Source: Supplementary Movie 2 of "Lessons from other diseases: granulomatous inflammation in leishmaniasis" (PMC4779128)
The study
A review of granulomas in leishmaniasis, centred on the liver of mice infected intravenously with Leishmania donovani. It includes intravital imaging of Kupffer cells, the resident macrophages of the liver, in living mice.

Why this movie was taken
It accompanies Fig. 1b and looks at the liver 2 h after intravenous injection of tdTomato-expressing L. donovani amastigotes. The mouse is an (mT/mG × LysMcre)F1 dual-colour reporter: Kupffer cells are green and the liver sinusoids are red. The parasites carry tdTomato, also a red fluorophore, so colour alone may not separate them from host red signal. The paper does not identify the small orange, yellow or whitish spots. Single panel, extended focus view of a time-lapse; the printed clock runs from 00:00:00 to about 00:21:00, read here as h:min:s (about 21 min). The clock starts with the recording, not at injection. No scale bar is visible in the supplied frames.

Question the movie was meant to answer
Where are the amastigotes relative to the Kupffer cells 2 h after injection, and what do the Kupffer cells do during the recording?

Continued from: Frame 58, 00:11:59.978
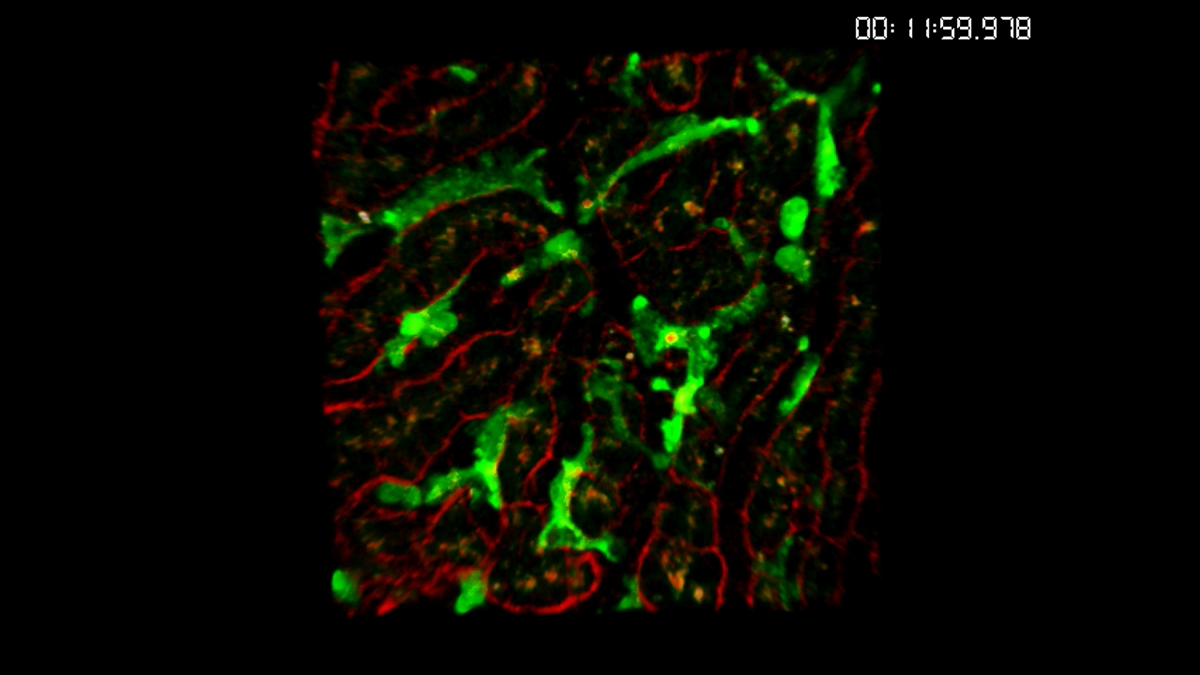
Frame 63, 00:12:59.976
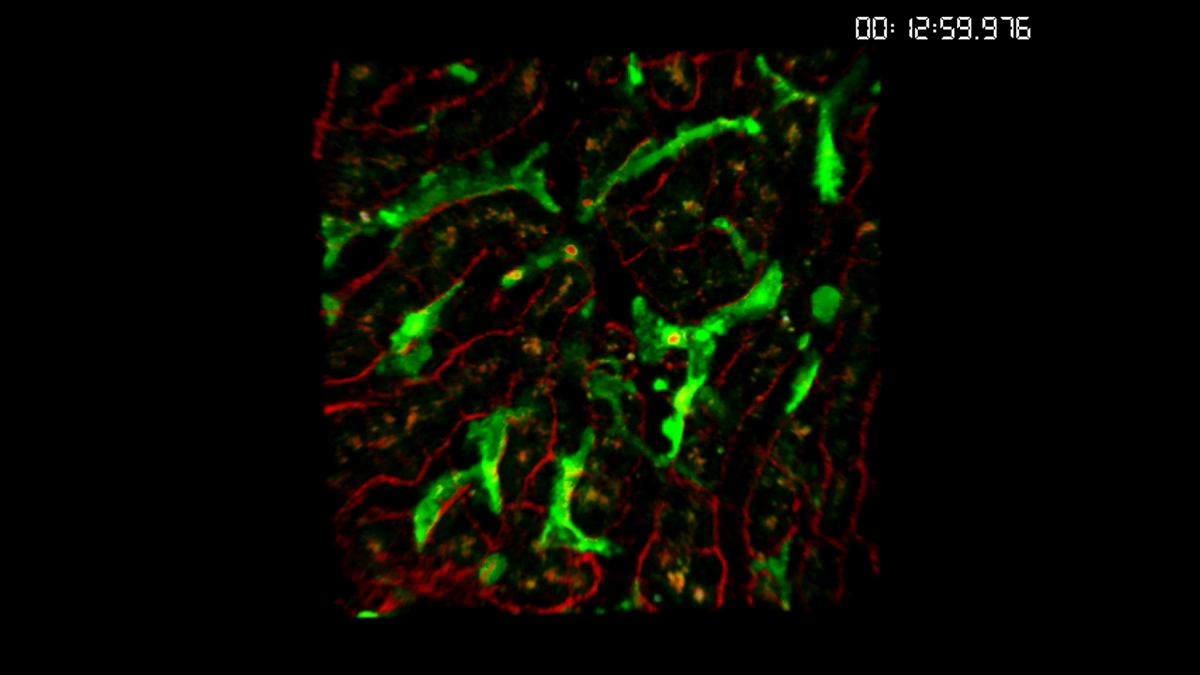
The Kupffer cells remain anchored while visiting leukocytes regroup around them. The two rounded GFP-positive bodies below the upper-right Kupffer cell both shift toward the central cell's right arm by 12:30, then part. One stays round and moves a little farther along the channel; the other touches the arm's tip and is no longer distinct by 13:00, when that arm is brighter and broader. It has probably flattened over the arm, as in the earlier fused-looking contact, though arm growth and the leukocyte's departure could look similar. Their pairing was brief, so nothing here suggests a lasting cluster.

The lower-left crawler likewise meets the Kupffer cell's arm, and together they form one tapered outline. Of the two bodies at the lower edge, one leaves the field while the other creeps inward.

The short cell's visitor is gone by 12:30, exposing its Tomato-range spot in place, which confirms overlap without displacement. The central and long cells keep theirs too. This favours retained amastigotes over handover to leukocytes, though their identity and internalisation remain unproven.

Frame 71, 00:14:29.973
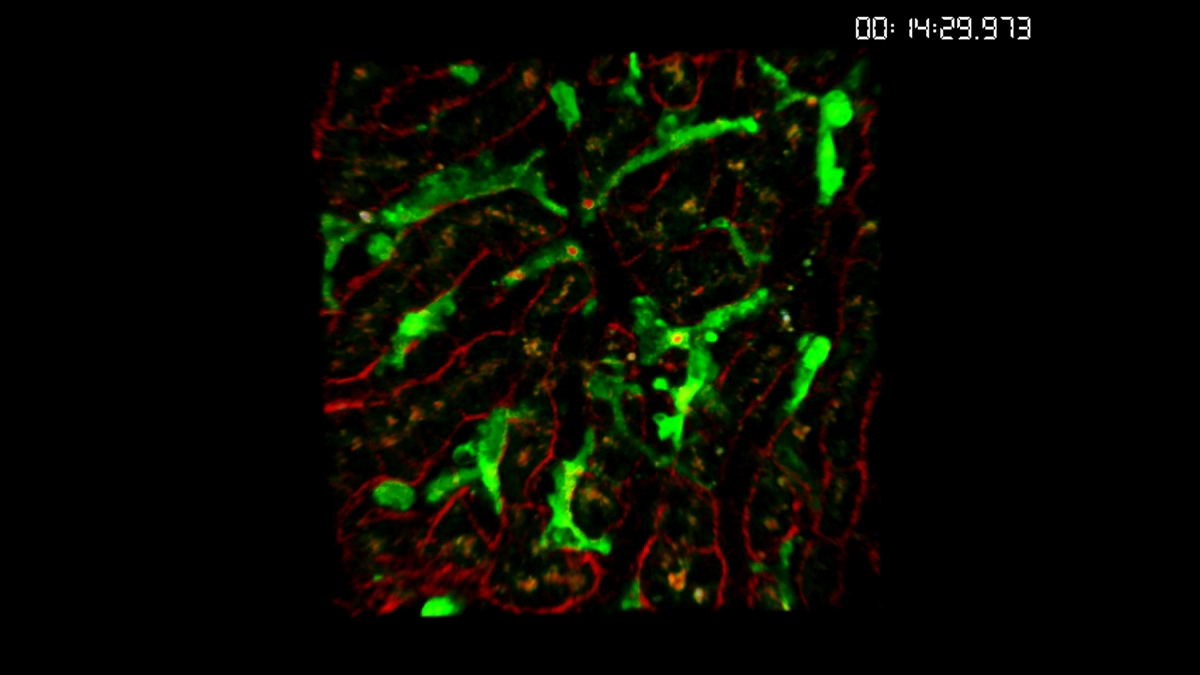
Visiting leukocytes crawl over the anchored Kupffer cells and leave again, and one appears to have crossed the cell holding a candidate parasite. The broad GFP-positive mass on the central cell's right arm shifts toward the cell body by 13:30. By 14:00 that arm is thin and the root of the lower arm is broad and bright. This fits the leukocyte I thought had flattened there sliding along the Kupffer cell, though cytoplasmic redistribution could look similar. The Tomato-range spot stays in the cell body and is not carried along, so again no handover is seen. It does keep creeping toward the branch point, and has now moved about one spot width relative to the vessels since 6:30.

The round body beyond that arm moves down the channel to the slender right-hand cell and becomes its club-shaped head by 14:30. This repeats the earlier joining and favours two cells in contact. The lower-left crawler rounds up and separates from the Kupffer arm, so their tapered outline was temporary.

Another bright body appears against the upper-right cell's flank and moves to its top, while a further one enters at the upper edge. The other Kupffer cells' spots also persist, fitting retained amastigotes.

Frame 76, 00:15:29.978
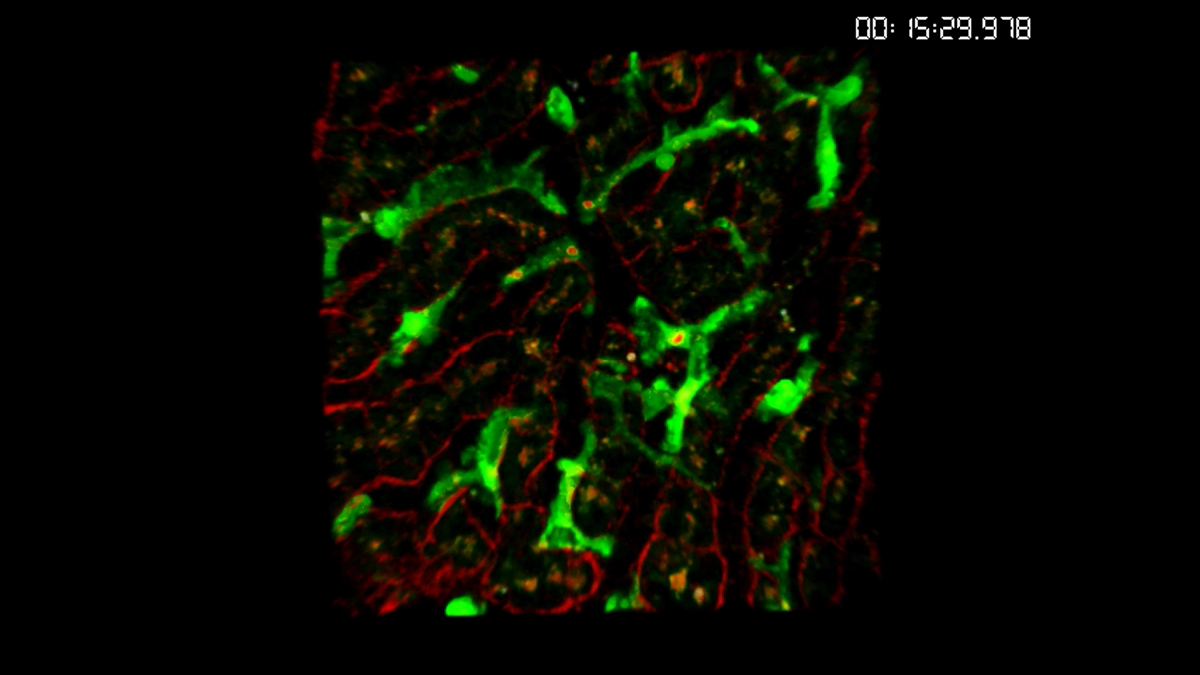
Leukocytes keep crawling over and along anchored Kupffer cells without visibly disturbing the candidate parasites. The bright club-shaped head of the slender right-hand cell becomes lobed by 15:00, then lies at the cell's lower end by 15:30, uncovering a thin, dim process and the small tip beyond it. A leukocyte sliding along that cell fits best, though contraction of one cell remains possible.

The long cell loses its dome on one side as a round body appears on the other, perhaps one leukocyte crossing it. The round visitor beside the upper-left Kupffer cell joins that cell's end. The lower-left crawler moves away and elongates again, so its rounding was another pause.

The central Kupffer cell withdraws the buds on its lower foot while a dim, broad lobe spreads beside the lower arm, just below the small fixed GFP-positive piece. It could be a ruffled sheet, or the leukocyte last seen over the root of that arm. The Tomato-range spots in the central, long and short cells all stay put, as retained amastigotes would.

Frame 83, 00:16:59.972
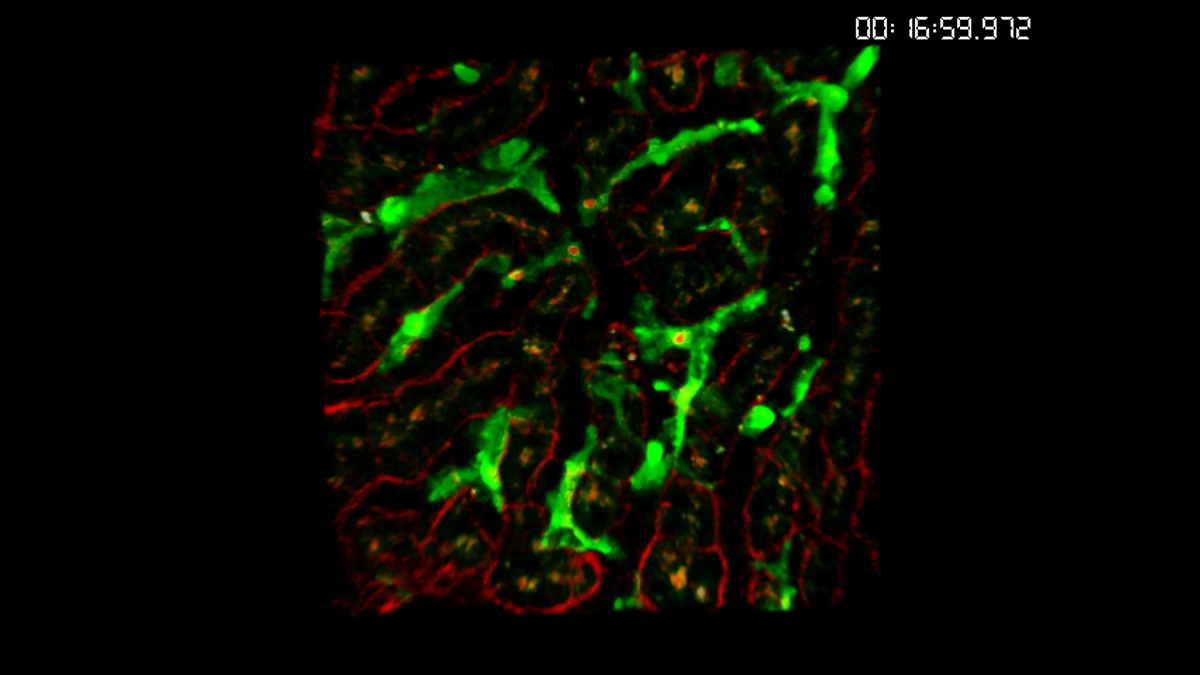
Visiting leukocytes detach from two anchored Kupffer cells, and the candidate parasites stay behind. The broad lobe beside the central cell's lower arm becomes a compact bilobed body by 16:00, slides to the foot by 16:30, then separates as an elongated cell by 17:00, leaving that foot thin. A leukocyte crawling off now fits better than ruffling, perhaps the one that seemed to cross the cell body. The small GFP-positive piece is a separate feature and stays in its place. The bright body on the slender right-hand cell likewise rounds up and pulls away, further supporting two cells.

Elsewhere, an oval crawler reaches the upper-left Kupffer cell and flattens against its sheet by 17:00, while an elongated body enters at the field's edge and touches the top of the upper-right cell. The lower-left crawler and a body at the lower edge leave view.

The Tomato-range spots in the central, long and short cells hold their positions. The departing leukocyte carries no visible spot, so no handover is seen, although internalisation remains unproven.

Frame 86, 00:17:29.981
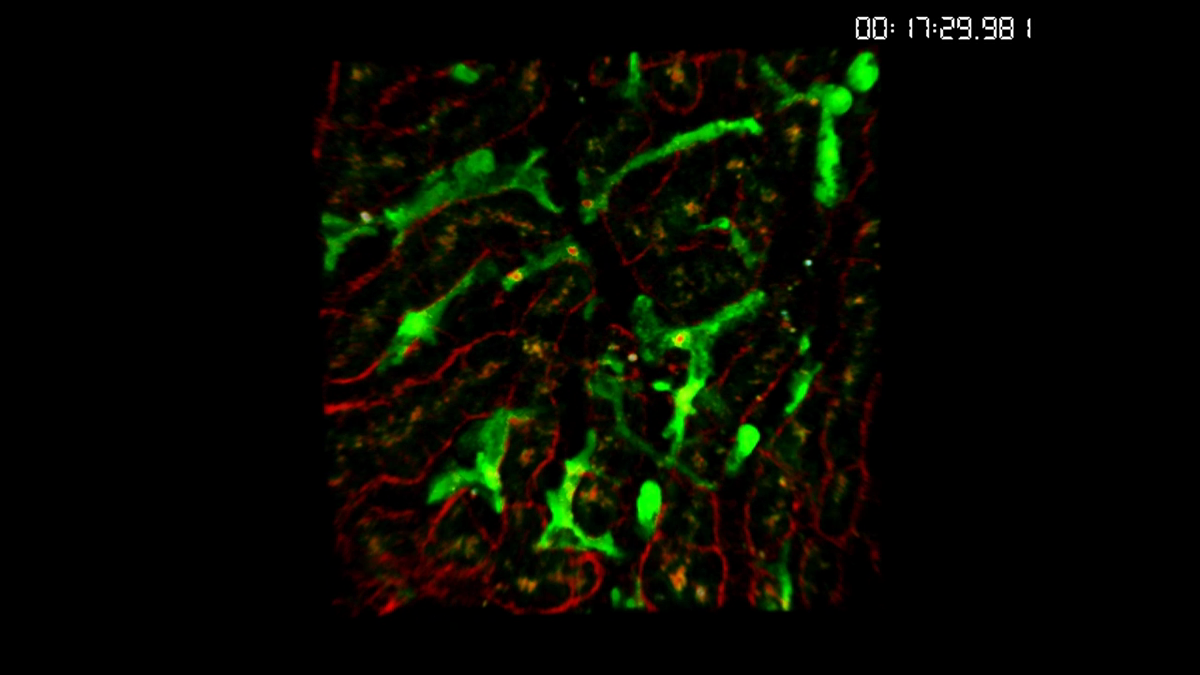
Two leukocytes that had just pulled off anchored cells keep crawling, each led by a thin, dim front with its brighter body behind. The one from the central cell's foot advances about a body length in 30 s and compacts into an oval. The one from the slender right-hand cell slides along its channel and stretches out. This fits actin-driven protrusion at the front, then contraction of the rear.

The first cell's departure exposes a long, faint GFP-positive process crossing beneath the central cell's foot, probably from the dim branched cell beside it.

On the upper-left Kupffer cell, the oval visitor slides onto the cell body, while the round one at its end is no longer distinct. Beside the upper-right cell, the newcomer at the top rounds up and the lower flank becomes one smooth rod.

The central cell reshapes its left lobes, yet its Tomato-range spot and both on the short cell stay put. The long cell's spot dims in place, perhaps from focus or overlap, so retention still fits best.

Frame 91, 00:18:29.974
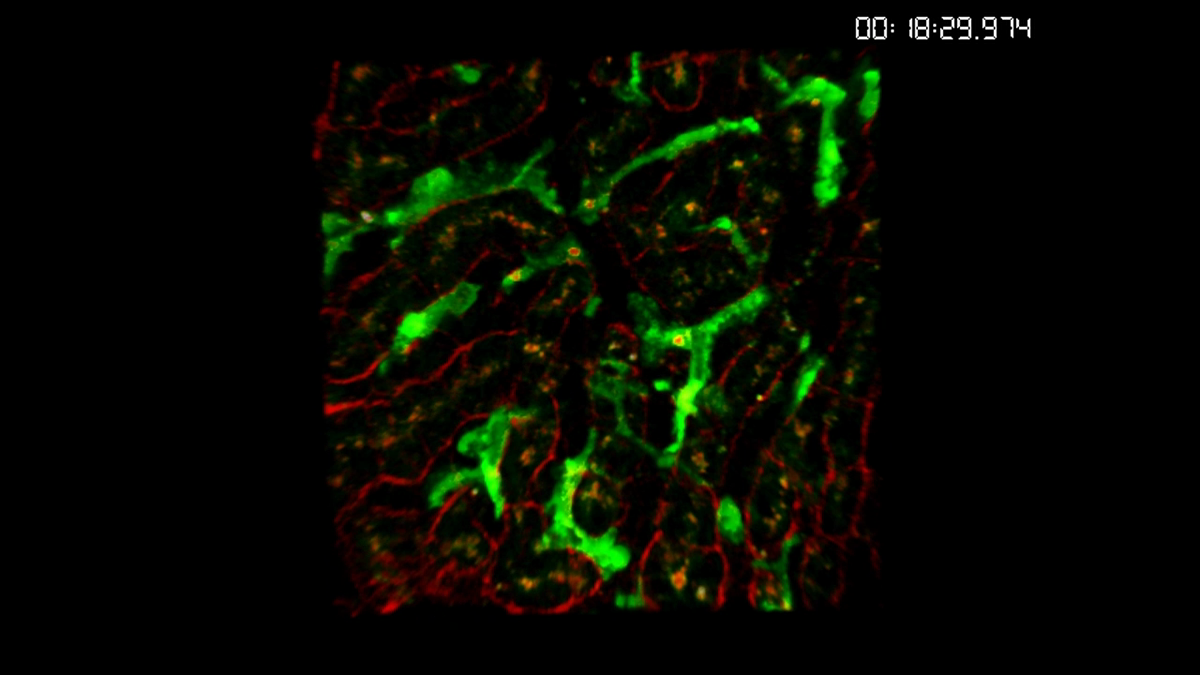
A crawling leukocyte passes from one anchored Kupffer cell to the next. The oval body that left the central cell's foot reaches the curved Kupffer cell below it by 18:00 and rounds up against the tip of its arm. By 18:30 it has spread into a broad, lobed end continuous with that arm. Repeated contacts like this suggest that leukocytes patrol along the macrophages, probably using adhesion molecules, though this movie cannot show which ones.

The cell from the slender right-hand Kupffer cell keeps crawling down its channel, stretched at 18:00, then about a body length farther on, shorter and dimmer, at 18:30. At upper left, the visitor glides about a body length along the Kupffer cell. At upper right, the round visitor already sitting on the Kupffer cell's top flattens into an irregular cap, while the newcomer behind it lengthens and slides down the vessel beside that cell.

The Kupffer cell at lower left curls a rounded lobe from its sheet, consistent with ruffling. Tomato-range spots in the central, short and long cells hold position; the long cell's spot remains visible, so its earlier dimming was not loss.

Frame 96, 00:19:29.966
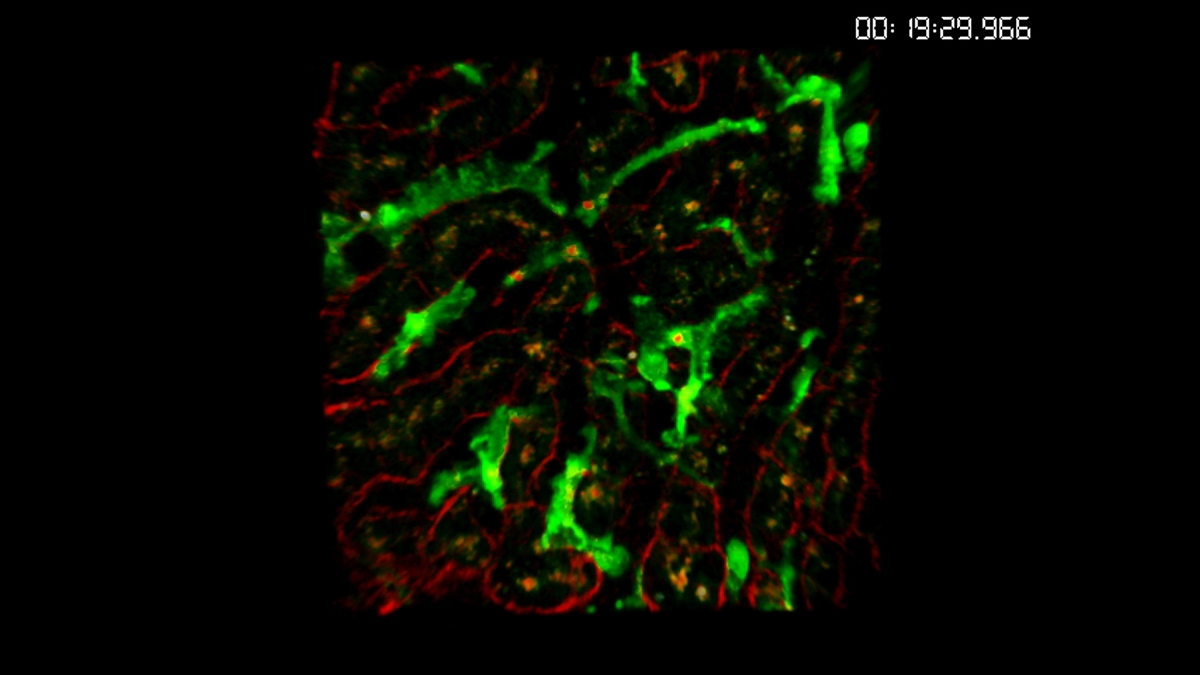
The visiting leukocytes keep making short contacts, and one lets go within a minute. The visitor that spread over the arm tip of the curved Kupffer cell tapers by 19:00, then rounds up at 19:30 behind a narrowed neck, as if detaching. The oval cell in the lower right-hand channel, the one that came from the slender cell, crawls on without stopping, covering about another body length in the minute, roughly half its earlier speed. A two-lobed cell glides down beside the upper-right Kupffer cell. At upper left, the visitor slides to its host's end, which turns rounder and brighter, and is then no longer distinct; it has probably flattened there. The host's sheet has a toothed, probably ruffling edge.

The central Kupffer cell's upper-left lobe fades to an isolated tip while a rounded bulb swells below its Tomato-range spot and touches the small GFP-positive piece. This could be shifted cytoplasm or a leukocyte previously overlapping the lobe. Its foot hooks, then frays. The spot does not follow the bulb, and those in the short and long cells also stay, so retention still fits best.

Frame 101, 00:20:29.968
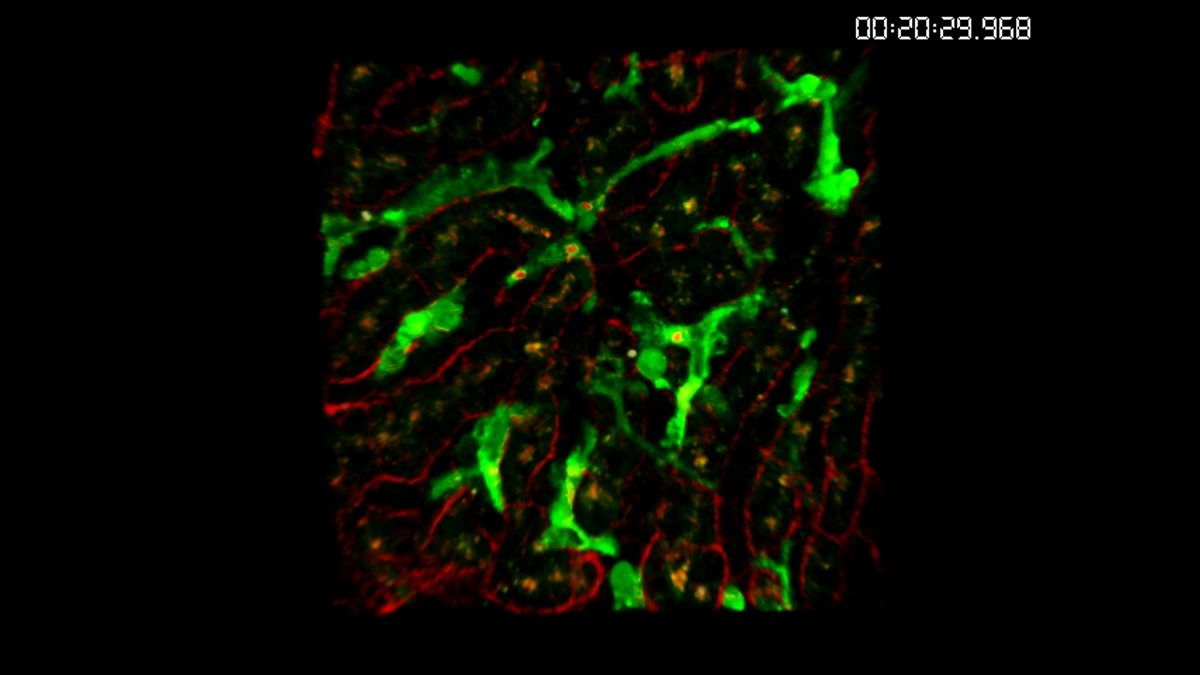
Visiting leukocytes keep leaving and joining anchored Kupffer cells. The rounded visitor on the curved Kupffer cell slides off its arm tip by 20:00 and lies clear of it by 20:30, completing a contact of about two and a half minutes. At upper left, the Kupffer cell's bright end dims as a GFP-positive body emerges beneath it, then moves away and becomes two-lobed. This is probably the visitor I lost sight of, so it had flattened there. Meanwhile, the two-lobed cell at upper right glides down, meets that Kupffer cell's foot and merges with its outline.

The central Kupffer cell's upper-left lobe fills in again while the round bulb persists, making a simple shift of cytoplasm less likely and a separate leukocyte more plausible. Thin loops form briefly at its foot, then on its other flank, without visible cargo, as ruffles would. Its Tomato-range spot and those in the short and long cells remain in place, still favouring retained amastigotes.

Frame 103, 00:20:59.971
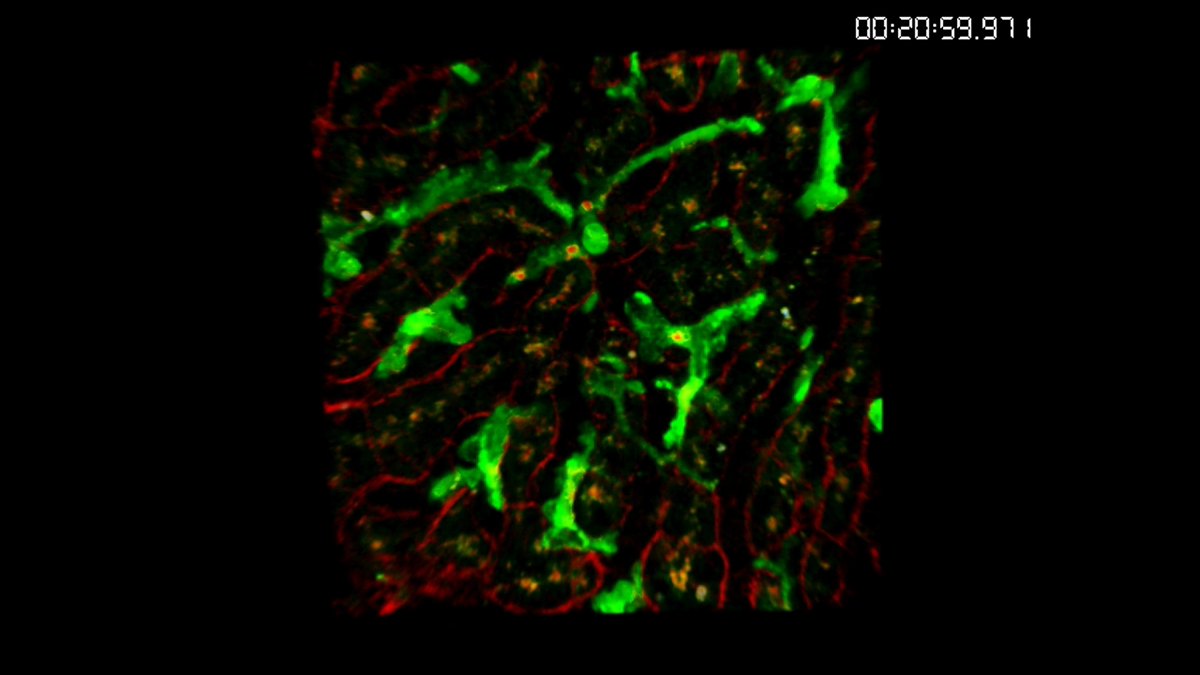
Kupffer cells hold their stations to the end of the recording while leukocyte traffic continues. A round GFP-positive body appears in the junction between the long and short Kupffer cells, almost touching a Tomato-range spot in each, yet neither spot moves. It is probably a newly arrived leukocyte, since the vanished bulb beneath the central cell lay several body lengths away, too far for the crawling seen here.

That bulb is replaced by a broader left lobe. The small GFP-positive piece, still in its place, becomes beaded and stretches toward the central cell's lower arm, as a thin process joined to that arm might. A flattened or departed leukocyte or a reabsorbed protrusion could each explain the bulb's loss. The upper-right Kupffer cell's visitor loses its rounded outline at the foot. The upper-left one crawls farther from its former host and rounds up against the GFP-positive cell at the field's left margin, and other bodies enter at the edges.

Over 21 min, the candidate amastigotes remained with anchored Kupffer cells despite repeated visits. This supports capture before recording began, but neither parasite identity nor internalisation is proven.

